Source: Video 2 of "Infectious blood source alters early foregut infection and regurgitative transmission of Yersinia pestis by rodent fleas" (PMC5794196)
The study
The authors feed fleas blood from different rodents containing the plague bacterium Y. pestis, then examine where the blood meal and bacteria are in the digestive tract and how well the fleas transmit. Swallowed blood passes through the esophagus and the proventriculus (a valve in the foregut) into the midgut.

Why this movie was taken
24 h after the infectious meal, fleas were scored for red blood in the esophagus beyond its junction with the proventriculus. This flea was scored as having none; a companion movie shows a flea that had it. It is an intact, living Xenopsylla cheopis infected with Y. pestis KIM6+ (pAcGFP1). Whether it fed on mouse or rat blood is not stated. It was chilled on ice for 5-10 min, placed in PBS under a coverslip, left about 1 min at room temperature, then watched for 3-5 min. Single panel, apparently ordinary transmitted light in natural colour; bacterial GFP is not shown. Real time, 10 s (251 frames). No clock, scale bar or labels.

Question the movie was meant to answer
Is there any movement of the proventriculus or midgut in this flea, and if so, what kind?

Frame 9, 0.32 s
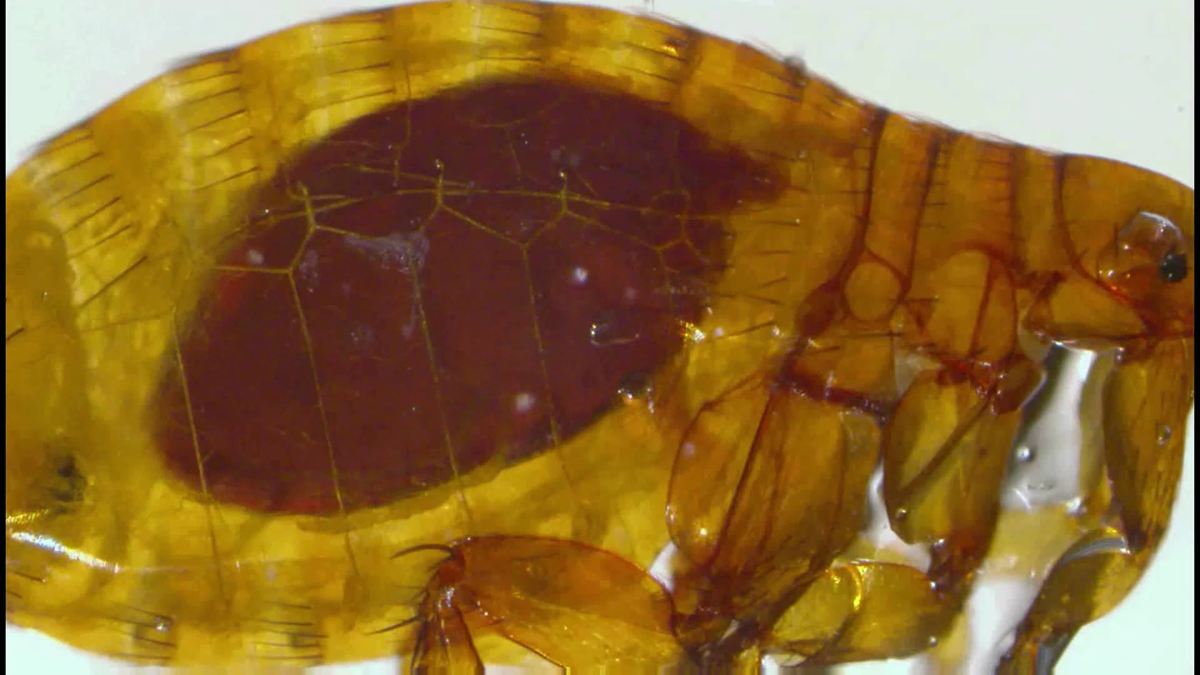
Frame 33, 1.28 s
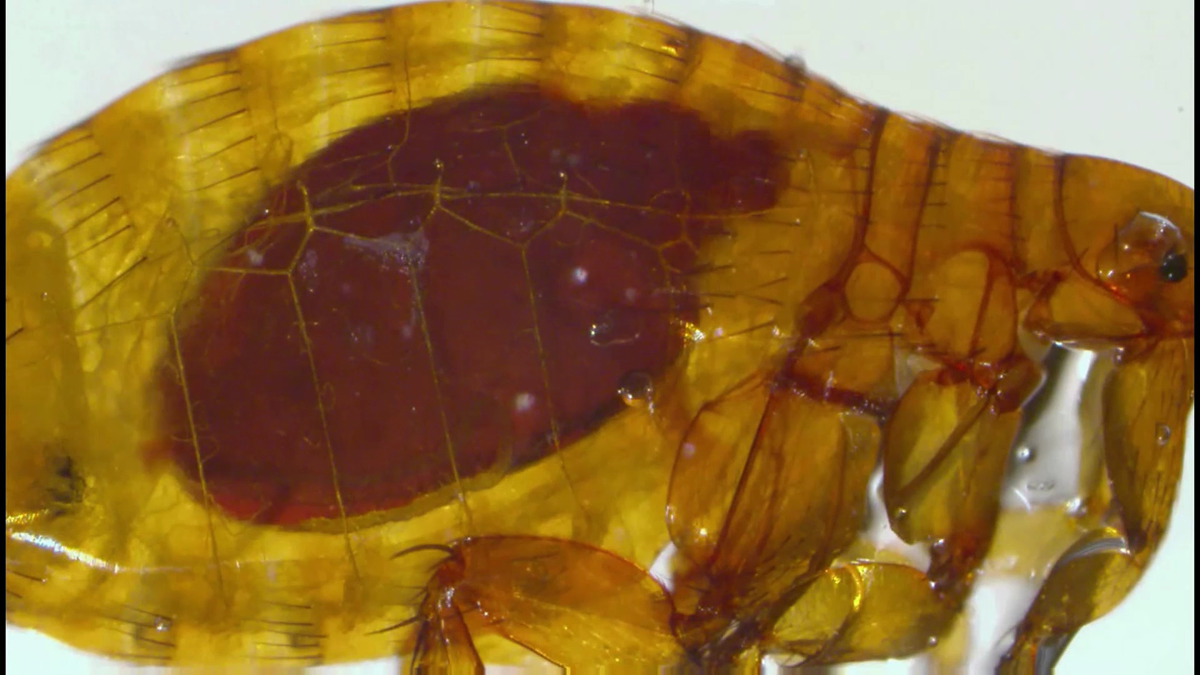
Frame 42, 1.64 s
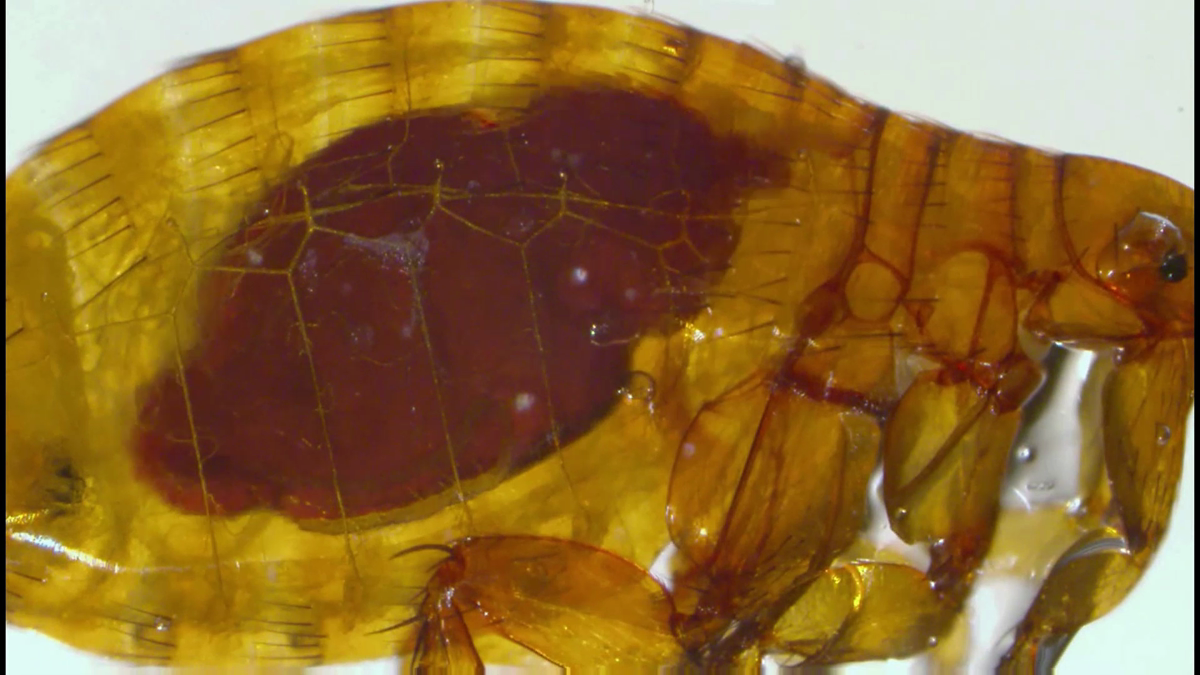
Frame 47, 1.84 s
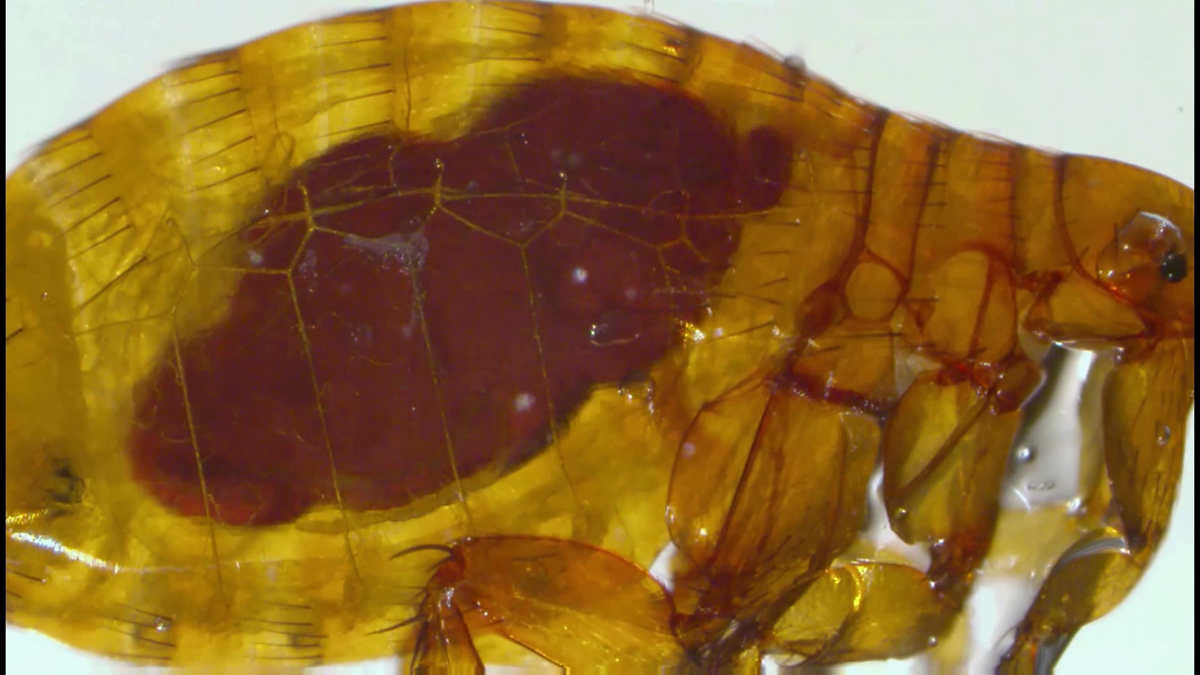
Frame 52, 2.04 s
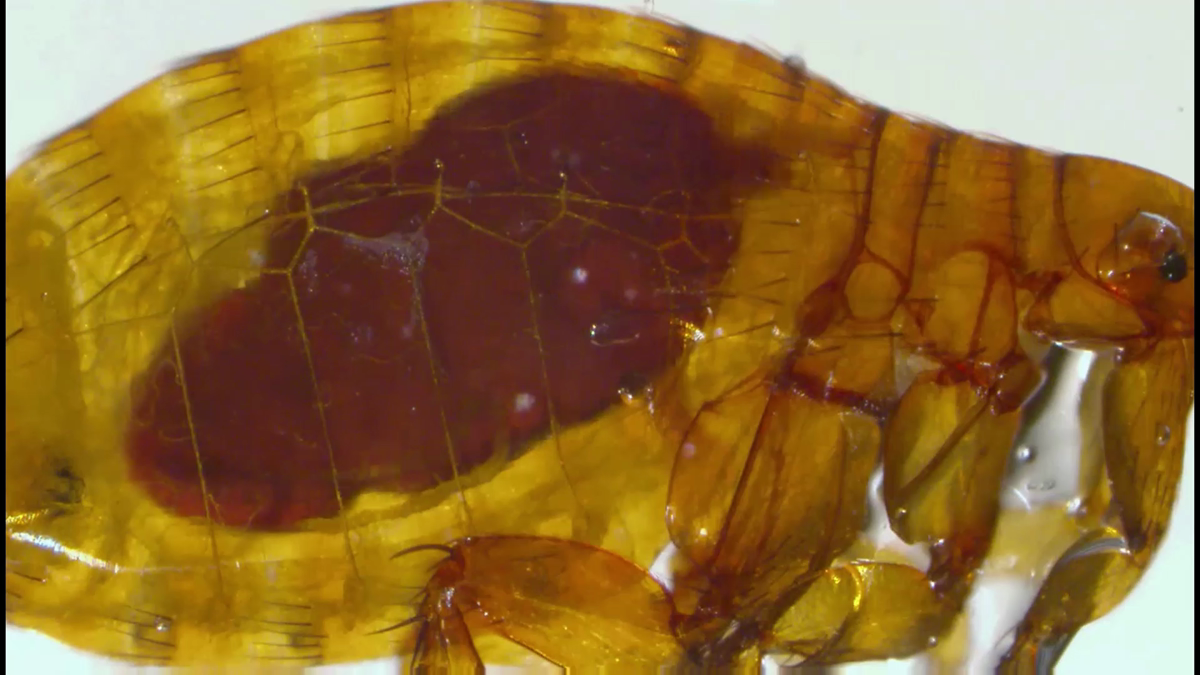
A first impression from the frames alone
The front lobe keeps a fast, steady beat that ignores everything the midgut body does. Frames show cone-knob-cone cycles about every 0.45 s through the colliding rings, the lone ring, the rear squeeze and the rests. The rear squeeze changes pressure and volume behind the lobe without a visible change in timing. Inference: a separate pacemaker, either in the proventriculus or the anterior midgut. Its insensitivity to load is notable, because stretch usually changes visceral muscle rhythm. Such a rhythm could set how often a valve fouled by bacteria is challenged.

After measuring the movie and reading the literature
Flea gut valve beats steadily through midgut waves
In one living, plague-infected flea the small blood-filled lobe at the valve end of the gut squeezes about 2.2 times a second and did not skip or greatly shift a beat during three slower midgut movements, but its size changes with them, small timing shifts cannot be ruled out, and each beat also dents the nearby midgut.

The proventriculus is the muscular valve between a flea's esophagus and midgut. In this flea a small blood-filled lobe at that end alternates between knob and cone. The first reader claimed the beat is steady and ignores the midgut. Steadiness is confirmed; 'ignores' is not. A separate pacemaker is untested: no isolated gut, nerve recording, uninfected flea or second beating flea is available.

Lobe area was measured in every frame. Twenty-one beats repeat at 456 and 461 ms, SD 12 ms, in the two uncut stretches. None is skipped. Intervals spanning midgut events do not differ from rest (8 against 11, +5 ms, p=0.42). After the three usable events, two front rings and one rear squeeze, beats shift by -29, +11 and +17 ms. None is unusual if normal jitter accumulates, but that test would reliably catch only 55-60 ms. If the beat is a rigid clock, the first ring and the squeeze do shift it significantly. So large resets are excluded, small ones are not.

Three more results cut against independence. The lobe empties less during the first ring and swells more when the body squeezes. The rhythm is not private: at rest the dorsal edge of the neighbouring midgut narrows at the same 2.18 Hz, later and weaker with distance, and almost absent ventrally. This could be conducted contraction or mechanical tugging. And the movie has jumps at frames 2-3 and 136-137, where a ring leaps and the lobe changes shape at once, so the rear 'lone ring' and first rear squeeze cannot be tested.

The best explanation (inference, about 70%) is the known proventricular contraction running as a fast rhythm beside slower peristalsis, with some coupling. The two front rings are 6.4 beats apart, which gives no sign of locking, but two rings cannot exclude one pacemaker whose occasional beats grow into waves.

The companion movie, a flea with esophageal blood, has an active midgut and no beat in this band. It is the paper's own contrast and not a repeat.

The paper reports regular, rhythmic proventricular contractions in 15 of 26 fleas without esophageal blood, and peristalsis without valve beating in others. Figs 1-5 and 7 plot no motility. Locust ganglia already provide a case of separate gut rhythms. What is added is a rate, a coarse timing test and the beat-linked narrowing, in one flea. Any link to a fouled valve is speculation. Long uncut recordings of many fleas, and isolated guts, would settle it.

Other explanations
1. One pacemaker at the lobe base drives everything and only some beats grow into rings. For: each beat is followed by delayed, decaying dorsal narrowing behind the lobe; both front rings become visible next to the lobe close to a beat. Against: rings 6.4 beats apart, and the rear squeeze begins at the far end. n=2 rings; about 20-25%.
2. Lobe passively filled by midgut pressure. For: its volume follows body events. Against: beat persists through quiet stretches. Under 3%.
3. The dorsal midgut narrowing is passive tugging and not a spreading contraction. For: dorsal only, and apparent speed (~1,000 px/s) differs from the rings (~230-250 px/s). Against: delay and decay with distance. Not resolved, about 50:50.
4. Playback or editing artefact. Cuts and held frames are real but cannot make a 2.2 Hz beat confined to the lobe end. Under 2% for the beat, but they limit every phase test.
5. Heart or body movement. Against: drift <=0.05 px, beat power localised at lobe. Under 5%.

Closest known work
Nearest: PMC5794196 (opened), same movie. Same: rhythmic proventricular contraction plus midgut peristalsis, and peristalsis without valve beating in other fleas. Left as new: the rate (2.2 Hz, CV 2.6%), a coarse timing test over 3 events, and beat-linked dorsal midgut narrowing, all in 1 flea.
PMC7185726 (opened, passages): rhythmic contractions of the proventriculus during feeding, pulsations that may dislodge the cast; no timing against midgut waves in passages read.
PMC12654628 (opened, passages): valve opens and closes rhythmically during blood uptake; no independence test in passages read.
PMC3429060 (opened, passages): locust frontal and hypocerebral ganglia make separate or synchronised foregut rhythms; same principle, different insect and isolated nerves.
PMC2933646 (opened, passages): Drosophila larval midgut junction about 10.7 contractions/min; regional control, no fast valve beat.
PMC5230758 (opened): no match for contraction terms.
PMC3969292 (search result only, not opened).

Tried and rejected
Fixed-threshold crossings were biased by slow volume changes (interval SD 22-26 ms), so local half-depth mid-times were used. Linear extrapolation of rings to the lobe gave phases 0.62 and 0.88 at one position, 0.26 and 0.50 at another: position-dependent, not used. Simulated frame holding alone gives about 6 ms SD against 12 measured, so the beat is not shown to be clock-perfect. Claim of no timing effect withdrawn to 'no large effect' after the rigid-clock test came out against it. A free search for narrowband rhythm in S1 only returned slow drift at the 0.5 Hz edge and is uninformative. Rear-edge tracker failed. A check, first script, ran out of memory.

